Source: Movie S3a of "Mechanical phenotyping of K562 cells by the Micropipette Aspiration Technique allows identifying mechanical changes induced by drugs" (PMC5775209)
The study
The authors use micropipette aspiration to measure the mechanics of single suspended human K562 erythroleukemia cells, untreated or incubated for different times with OTC, a veterinary oxytetracycline formulation (Ossitetraciclina liquida 20%, 4 µM). A step of negative pressure is applied, and the length of the cell protrusion drawn into the pipette is followed over time.

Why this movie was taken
It is one of two example movies (S3a and S3b) of a cell exposed to OTC for 16 h and then held at a constant negative pressure of 30 Pa. Single panel, grey-scale differential interference contrast (DIC), with no fluorescent marker. The cell body is on the left, outside the glass pipette; the pipette enters from the right with the protrusion inside it. One image per second, 200 frames (about 200 s), played faster than real time. No clock or scale bar is visible in the frames seen; the pipettes used have an internal diameter of about 5–10 µm. The frame at which the pressure step is applied is not stated.

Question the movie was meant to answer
How does the protrusion of an OTC-exposed cell behave over time under constant aspiration pressure?

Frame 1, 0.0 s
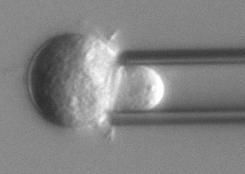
A K562 cell, a non-adherent erythroleukemia cell, is being held in suspension by suction, so its shape is set by its own mechanics rather than by adhesion. Beneath its plasma membrane lies an actomyosin cortex, a thin contractile network that carries tension and is tethered to the membrane by linker proteins; inside are viscous cytoplasm and a large nucleus. In suspended cells generally, suction draws in a tongue of cell that first stretches elastically and then creeps as cortical crosslinks turn over and cytoplasm flows, while membrane folds supply extra surface. Myosin contraction can oppose that creep or even pull the tongue back. Holding 30 Pa after 16 h of OTC tests whether this balance still yields steady creep, or something less passive.

The cell is already deformed: its protrusion reaches about one bore diameter past the pipette mouth, beyond a simple hemispherical cap, so it has begun yielding to suction, although one frame cannot show whether it is still advancing. The smooth, rounded front fills the bore, consistent with a surface under tension and no obvious local bleb. The body outside remains round, about twice the bore's width, with granular cytoplasm near the mouth. The protrusion looks smoother, with few granules; the nucleus cannot be confidently located.

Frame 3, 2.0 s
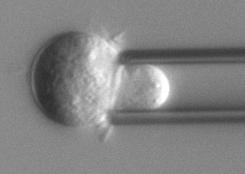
The OTC-treated cell is still yielding to suction: its protrusion lengthens by roughly a tenth of the bore width in two seconds, advancing by similar amounts in each second relative to the mouth. The rear of the cell moves toward the pipette a little over half as far as the front advances. The small volume added to the protrusion would shrink the large body only slightly, so the body is probably also being drawn against the mouth and flattening there. Tip advance therefore may combine cortical deformation with seating of the whole cell.

The front stays smooth and rounded, with no local bulge that would suggest membrane peeling off the cortex, and granules are now clearer behind it, consistent with cytoplasm entering along with the surface. The likely basis is elastic stretch passing into viscous creep as actin crosslinks slip and membrane folds open. Two seconds cannot separate these, and there is no sign yet of contractile pullback.

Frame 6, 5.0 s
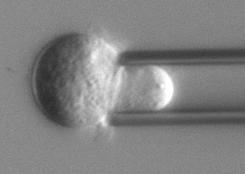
The OTC-treated cell keeps flowing into the pipette, but more slowly: the protrusion gains a little under a tenth of a bore width in three seconds, a distance it previously covered in about two. Most of the slowing follows the first second. The rear of the body now moves only about a third to half as far as the tip, so seating against the mouth is contributing less and more of the advance is real deformation.

A granule just behind the front travels with it at constant spacing, so the cap moves as a unit while the cylinder behind it lengthens. This argues against membrane peeling off the cortex, which would open a clear, granule-free gap. Deceleration fits a viscoelastic cortex whose fast elastic stretch is giving way to slower creep, limited by crosslink turnover and cytoplasmic viscosity. Myosin resistance could also slow it, but the tip never retreats, and this interval is too short to distinguish them.

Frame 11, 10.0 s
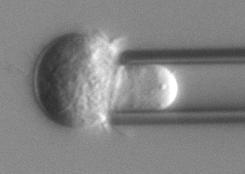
The OTC-treated cell continues to creep inward, gaining a little under a tenth of a bore width in five seconds, roughly half to two thirds of its previous average speed. After a quicker first second the tip advances at a small, fairly even rate, as expected for flow limited by cortical turnover and cytoplasmic viscosity. The body's rear follows by less than half as much.

The granule behind the front now lags, and its gap to the tip widens by about a quarter, so the cap no longer moves as a unit and the earlier argument against membrane detachment weakens. Either the cap is stretching, fluid is passing through the cytoskeleton ahead of the granule, or membrane is beginning to lift off cortex. The smooth front shows no distinct bleb.

Outside the mouth, fine fringes change shape within seconds, probably ruffles or folds driven by actin, which would also hold spare membrane. The tip still shows no retraction.

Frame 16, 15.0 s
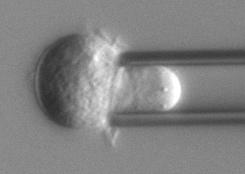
The OTC-treated cell keeps creeping inward while still slowing. Its protrusion gains about 7% of the bore width in five seconds, roughly three quarters of the previous five-second gain, in small increments without a pause or pullback. The deceleration is gentler than at the start but has not levelled off, as expected when fast elastic stretch is spent and flow is increasingly limited by crosslink turnover and cytoplasmic viscosity. The body's rear moves in about a third as far as the tip, so settling against the mouth still contributes a minor share.

The granule behind the front advances only about half to two thirds as far as the tip, widening the gap again. The front remains a smooth cap with no distinct bleb, so cap stretching or fluid seeping past a slower cytoskeletal mesh remains as plausible as early membrane detachment.

Beside the mouth, the free surface extends thin projections that form a V within seconds, probably actin-driven folds or ruffles. Their remodelling suggests an active cortex, but reveals no contraction opposing the creep.

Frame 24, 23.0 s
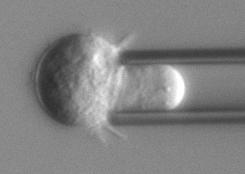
The OTC-treated cell keeps creeping inward under the constant load, but a little more slowly. Its protrusion gains about 8–9% of the bore width in eight seconds, roughly a quarter less per second than before, with no clear pause or pullback. The rear of the body now hardly moves, so the gain comes mainly from the cortex and cytoplasm yielding. The slight slowing could reflect strain building in a still-elastic cortex, shrinking membrane reserves or growing myosin resistance; tip motion alone cannot separate them.

The granule behind the front still advances only about 60% as far as the tip, so their gap keeps widening, by about an eighth. The front region is therefore still stretching or filling ahead of the granule, and slow lifting of membrane off the cortex remains possible, although the front stays a smooth cap.

Beside the mouth, the lower V opens and one arm swings toward the pipette, while a straight projection lengthens on the opposite side. These are probably actin-supported filopodia or ruffles seen edge-on, showing continued surface remodelling outside the pipette while the protrusion creeps.

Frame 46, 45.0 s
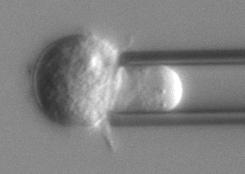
The OTC-treated cell has stopped creeping and begun to pull its protrusion back. The tip gains only about 4% of the bore width by 30 s, stalls until about 34 s, then retreats by 8–9%, fastest in the last four seconds. The body's rear moves outward by roughly half as much, so the cell is partly shifting back out of the mouth as well as shortening its tongue.

A passive viscoelastic cell under constant suction should slow or flow, not reverse, so retraction points to active tension, probably myosin pulling on a cortex reinforced by newly assembled actin. A drop in pressure could mimic this, and no pressure readout excludes it. The granule behind the front, if it is the same one, moves back farther than the tip, consistent with the internal mesh contracting ahead of the membrane; the cap remains smooth, without a distinct bleb.

Outside the mouth, the lower V resolves into one longer projection while the upper one shrinks, so surface remodelling continues.

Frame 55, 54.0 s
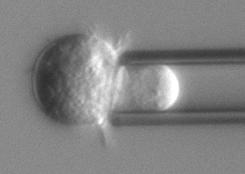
The OTC-treated cell keeps pulling its protrusion back, and the retraction is gradual rather than a brief twitch. The tip withdraws by another 7–8% of the bore width in nine seconds, making about 15% since the 34 s turnaround. The body's rear moves outward only about a quarter as far, so shortening of the tongue now accounts for most of the withdrawal.

Continued shortening against suction favours sustained myosin tension in the cortex. Recoil after a sudden pressure drop would probably be fast at first and then fade; a slow pressure drift remains possible. The granule behind the front grows fainter but moves back farther than the tip, and coarse patches deeper in the tongue return toward the body with it. Cytoplasm is therefore flowing out as the cap retreats. The cap stays smooth, without a bleb.

Outside the mouth, the upper projection regrows and splits into a V while the lower one shortens and swings toward the body. Cell surface released by retraction may feed these folds, but they were also remodelling during creep, so the link is uncertain.

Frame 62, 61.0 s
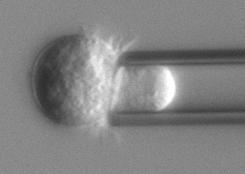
The OTC-treated cell keeps withdrawing its protrusion at much the same pace. The tip retreats by about 6–7% of the bore width relative to the mouth in seven seconds, a figure slightly uncertain because the pipette itself shifts. The body's rear hardly shifts relative to the mouth, so the loss is mainly shortening of the tongue. Persistent retreat still favours sustained cortical myosin tension over a brief recoil, although slow pressure loss remains possible.

The front becomes asymmetric: its lower edge against the glass pulls back farther than its upper edge. Uneven cortical tension or unequal wall friction could cause this. The front remains continuous, with no distinct bleb.

Outside the mouth, one upper projection straightens, lengthens and leans over the pipette, while the lower one dwindles to short, faint bristles. These opposite changes suggest local actin assembly and disassembly, though projections could also swing out of focus.

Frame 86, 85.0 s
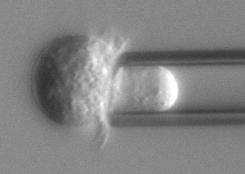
The OTC-treated cell finishes its retraction and begins yielding to suction again. Its protrusion retreats about another 5% of the bore width, bottoming out at about 69–73 s after losing over a quarter of a bore width in all. It then advances by roughly 9%, recovering about a third of what was lost. The body's rear also shifts inward, although pipette drift makes its share uncertain.

This reversal weakens a steady pressure loss as the explanation, since suction can still draw the cell in; a pressure fluctuation remains possible. More likely, active tension rose and is now partly relaxing, through myosin unloading or actin turnover in the cortex, which lets creep resume. One cycle is not enough to call it an oscillation.

The lower edge of the front, which had retracted farther, now advances faster than the upper edge and catches up, so the earlier asymmetry was transient; no bleb forms. Outside the mouth, the lower projection regrows, shortens and then lengthens into a thick curved strand, while the upper one swings upright, splits and shortens, so surface remodelling continues through both phases.

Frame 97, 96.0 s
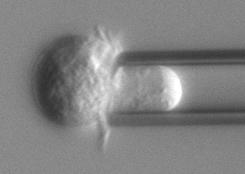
The OTC-treated cell keeps yielding to suction at a nearly constant rate. The protrusion gains about 9–10% of the bore width in 11 seconds, a little under 1% per second throughout and close to its pace since the turnaround, with no pullback. Together with the gain before 85 s, this recovers about two thirds of the retraction. The body's rear hardly follows inward, so the advance is mainly deformation rather than reseating.

A passive viscoelastic cell under constant load should slow as it creeps, and this cell did so during its first advance. A steady rate now suggests that cortical resistance is no longer building with strain, probably because myosin is unloading or actin crosslinks are turning over as fast as the cortex stretches. A slow pressure rise could look the same.

The two edges of the front now advance nearly together, so the cap moves as a unit; it shows no distinct bleb. Outside, a second upper projection rises to form a V and swings away from the pipette, while the lower strand persists and kinks.

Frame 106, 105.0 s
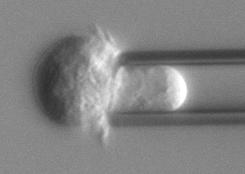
The OTC-treated cell keeps giving way to suction. Its protrusion gains about 9–11% of the bore width in nine seconds, in small steps without sustained pullback and at about the same rate as before. This roughly offsets the whole earlier retraction, returning the tip to near its previous maximum. The body's rear moves in only slightly, so cortex and cytoplasm are still yielding.

A passive viscoelastic cell should slow as strain builds, so undiminished creep fits a cortex whose active resistance remains low after contraction, probably through myosin unloading or actin turnover. A coarse patch in the protrusion drifts inward broadly with the tip, so cytoplasm is entering too. The smooth dome shows no distinct bleb.

Outside, ruffled surface spreads along the lower flank near the mouth while the lower strand shortens and thickens. The upper V persists, so surface remodelling again accompanies creep rather than belonging only to retraction.

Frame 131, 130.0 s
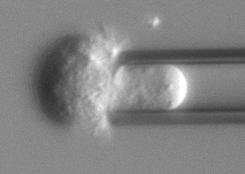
The OTC-treated cell passes its first maximum, stalls, and begins a second retraction. Its protrusion gains about another 7% of the bore width, most of it by 113 s, and reaches a maximum near 117 s that lies about 7% of a bore width beyond the first one. It then withdraws by about 6% by 130 s, more than pipette drift can explain. The body's rear shifts only slightly.

The cell turned back at a greater extension than before, so a fixed elastic limit or an exhausted membrane reserve is not a sufficient trigger; those would also stop creep rather than reverse it. Myosin recruited to or reassembled in the stretched cortex is the more likely cause, although a pressure fluctuation could mimic it. As in the first retraction, the lower edge of the front pulls back farther than the upper. A granular spot lies against the inner face of the smooth cap at the end, so no clear gap suggests membrane lifting off the cortex.

Outside the mouth, the upper V swings upright, collapses into a compact knob and then fans into fine ruffles, while the lower strand forks and shortens into a broad tuft. Surface actin probably keeps turning over through the stall and reversal.

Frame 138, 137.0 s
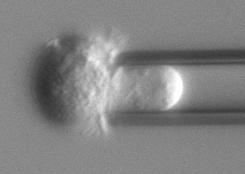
The OTC-treated cell's second retraction continues and quickens. The tip withdraws by about 5–6% of the bore width relative to the mouth, in small steps with brief plateaus and somewhat faster than over the preceding seconds. The body's rear shifts outward by perhaps a third to half as much, so shortening and displacement of the whole cell both contribute.

A second sustained reversal favours repeated active tensioning, probably myosin recruited to or reassembled in a stretched cortex; exhausted membrane reserves would stop creep but not reverse it. Pressure fluctuation still cannot be excluded. The lower edge of the front again leads the withdrawal, so one side of the tongue probably carries more tension or less wall friction. The cap stays smooth, and coarse material inside the tongue moves back toward the body with it.

Outside the mouth, the lower tuft condenses into one thick projection and the upper fan splits, then broadens, so surface actin probably keeps remodelling. The tuft over the upper rear is a loose particle drifting past, not a fold.

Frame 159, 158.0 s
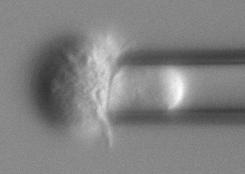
The OTC-treated cell's second retraction slows and runs down into a near standstill. The protrusion withdraws about another 5% of the bore width by roughly 150–154 s, more slowly than in the preceding seconds, and the body's rear hardly moves. Altogether it has lost just under a fifth of a bore width, less than in the first retraction. A contracting cortex is probably approaching balance with suction, as active tension stops rising; slow pressure drift could look similar. This resembles the bottom of the first cycle, but renewed creep is not established: the apparent advance at 158 s coincides with a focus shift that blurs the front, the rear and the pipette walls. The front shows no distinct bleb.

Outside the mouth, the lower projection forks and then appears as one long curved strand, while the upper fan opens into a V by 151–154 s. Surface actin is therefore probably still remodelling while tongue length barely changes, although the last frame's loss of upper detail is probably focal.

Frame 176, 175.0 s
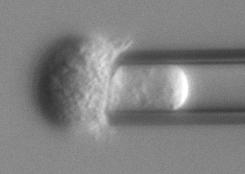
The OTC-treated cell yields to suction for a third time, completing a second cycle of contraction and relaxation. With focus regained by 161 s, its protrusion advances about 8–10% of the bore width by 175 s, in small, fairly even steps without clear pullback, recovering perhaps two thirds or more of the second retraction. The body's rear moves inward by less, so the gain is probably mainly deformation.

Turnarounds at maximum extension lie roughly 80 s apart, as do those at minimum extension, so this now looks like slow oscillation rather than isolated contractions. A plausible mechanism is that stretch or calcium signals recruit myosin to the cortex, then myosin unloading and actin turnover lower its tension. Periodic pressure fluctuation remains the main alternative. The smooth cap shows no bleb.

Outside the mouth, the long lower strand shortens, folds toward the body and dwindles to bristles, while upper projections rise and lean over the pipette, probably through continued actin remodelling.

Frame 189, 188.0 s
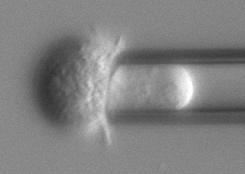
The OTC-treated cell is still in its yielding phase: the protrusion advances by about another 10% of the bore width in 13 seconds. It moves in small, even steps, with no slowing or pullback by the end. The body's rear moves little, so this is mainly deformation rather than reseating. The tip has recovered the whole second retraction, passes its previous maximum at about 180 s and ends roughly 7% of a bore width beyond it.

Continued creep past this extension argues against a fixed membrane reserve or elastic limit as the trigger for the turnaround; the resistance probably depends on when cortical myosin tension next rises. An 80 s rhythm would put that near 194 s or a little later, so its absence here is not yet a test. A coarse cytoplasmic patch drifts inward roughly with the tip, and the cap shows no bleb, so cytoplasm is probably flowing in with the cortex.

Outside the mouth, the upper projection swings upright while a lower strand regrows from about 179 s and gains a fainter second arm, probably through renewed actin assembly.

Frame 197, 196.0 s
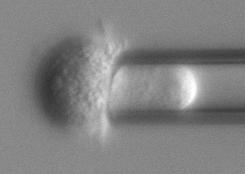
The OTC-treated cell is still yielding to suction. Its protrusion gains roughly 5–8% of the bore width relative to the mouth in eight seconds, with no pullback. The body's rear shifts inward about half as far, even after allowing for slight drift of the pipette, so part of the gain is the whole body settling farther toward the mouth and part is deformation. The tip is now about 14% of a bore width past its previous maximum, which further weakens a fixed membrane or elastic limit as the trigger for retraction. Cortical myosin tension has probably not yet risen enough to oppose suction. The turnaround expected near 194 s has not appeared, but two seconds' delay hardly tests so loose a rhythm.

The coarse cytoplasmic patch advances only about half as far as the tip, so the front region may be stretching or filling with fluid ahead of it; the smooth cap shows no bleb.

Outside, an upright upper projection forms a V with the leaning one, which then frays into bristles. The two lower arms merge into a broad tuft, probably through actin remodelling, although a slight focus change softens their outlines.

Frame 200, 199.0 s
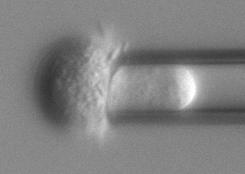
The OTC-treated cell nearly stops yielding as the recording ends: over three seconds its protrusion changes by no more than about 1–2% of the bore width relative to the mouth, within the uncertainty left by slight pipette drift. The advance seen before 196 s has therefore paused near the greatest extension so far, but no pullback is visible. Cortical tension may be rising again to balance suction, as before the two earlier retractions, yet brief plateaus also occurred during creep. The movie thus shows two cycles of retraction and renewed creep under nominally constant pressure, favouring active actomyosin tensioning over passive flow, with a third turnaround untested and pressure fluctuation still not excluded.

The cap remains smooth, without a bleb. Outside the mouth, short upper projections lean over the pipette as slanted strands, while a narrow oblique groove appears on the body from 198 s, probably a surface fold or a projection coming into focus.

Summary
A suspended K562 cell balances suction against cortical tension: actin crosslink turnover and cytoplasmic flow let its protrusion creep inward, while myosin contraction can oppose or reverse that creep. No molecule is labelled, so the actomyosin roles are inferred.

The protrusion was about one bore width long at 0 s. It lengthened quickly, then ever more slowly, by nearly half a bore width by 23 s, and stalled near 34 s. It then retracted by over a quarter of the bore width, bottoming out at 69–73 s. It crept forward again at a nearly steady rate, passed its first maximum, reached a second at about 117 s, roughly 7% of a bore width farther in, and withdrew by just under a fifth until about 150–154 s. A third advance carried it about 14% past the second maximum before a plateau at 196–199 s. The front stayed smooth without a distinct bleb, and coarse material inside the tongue moved in and back out with it, so cap and cytoplasm moved together. Folds and projections outside the mouth remodelled throughout.

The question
In this cell, the protrusion alternates between creep and retraction under nominally constant suction while lengthening overall. It does not simply creep toward a plateau. The movie answers clearly for tip behaviour: the protrusion is shorter at 85 s than at 23 s, withdraws again between about 118 and 150 s, and is longest near the end. Like turnarounds are roughly 80 s apart, but two cycles do not establish a regular rhythm. The 158 s frame is defocused and weak for measuring length.

The cause is answered only partly. Active actomyosin tension is most likely, but pressure is not displayed, so its fluctuation is not excluded by this movie alone. The paper's untreated example (S1) creeps inward for 99 s without reversing, and its second 16 h example (S3b) also swings back, more slowly, over about 60 s. The supplement's legend reports that blebbistatin turned the oscillation into continuous growth. Suspended fibroblasts held at constant force likewise contract and relax slowly, and blebbistatin leaves only elongation [PMC4275901]. Together these favour myosin. Single example cells still cannot show how often OTC causes this.

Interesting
1. The second retraction is smaller than the first, and each cycle ends farther in. Irreversible cortical yielding may underlie the oscillation, with its timing set by myosin rather than by a fixed length. I am confident of the net elongation, less sure of the damping. Longer recordings with logged pressure and labelled myosin would test this.

2. Projections cluster near the mouth while the rear looks smooth. Local stretch may promote actin assembly there, or the cell may already have carried them: in S3b projections are present before the tongue's rapid advance, and the untreated cell in S1 shows none as prominent. I am moderately sure of the pattern, since focus and DIC shading could hide projections at the rear. LifeAct imaging before and during aspiration, with Arp2/3 or formin inhibition, would separate these.

3. The lower edge of the front pulled back farther than the upper in both retractions, and caught up during the advance between about 73 and 85 s. That side may have a more contractile cortex or lower wall friction. I am fairly sure of the pattern, not of its cause. Imaging labelled myosin II and actin while comparing coated and uncoated pipettes would distinguish them.

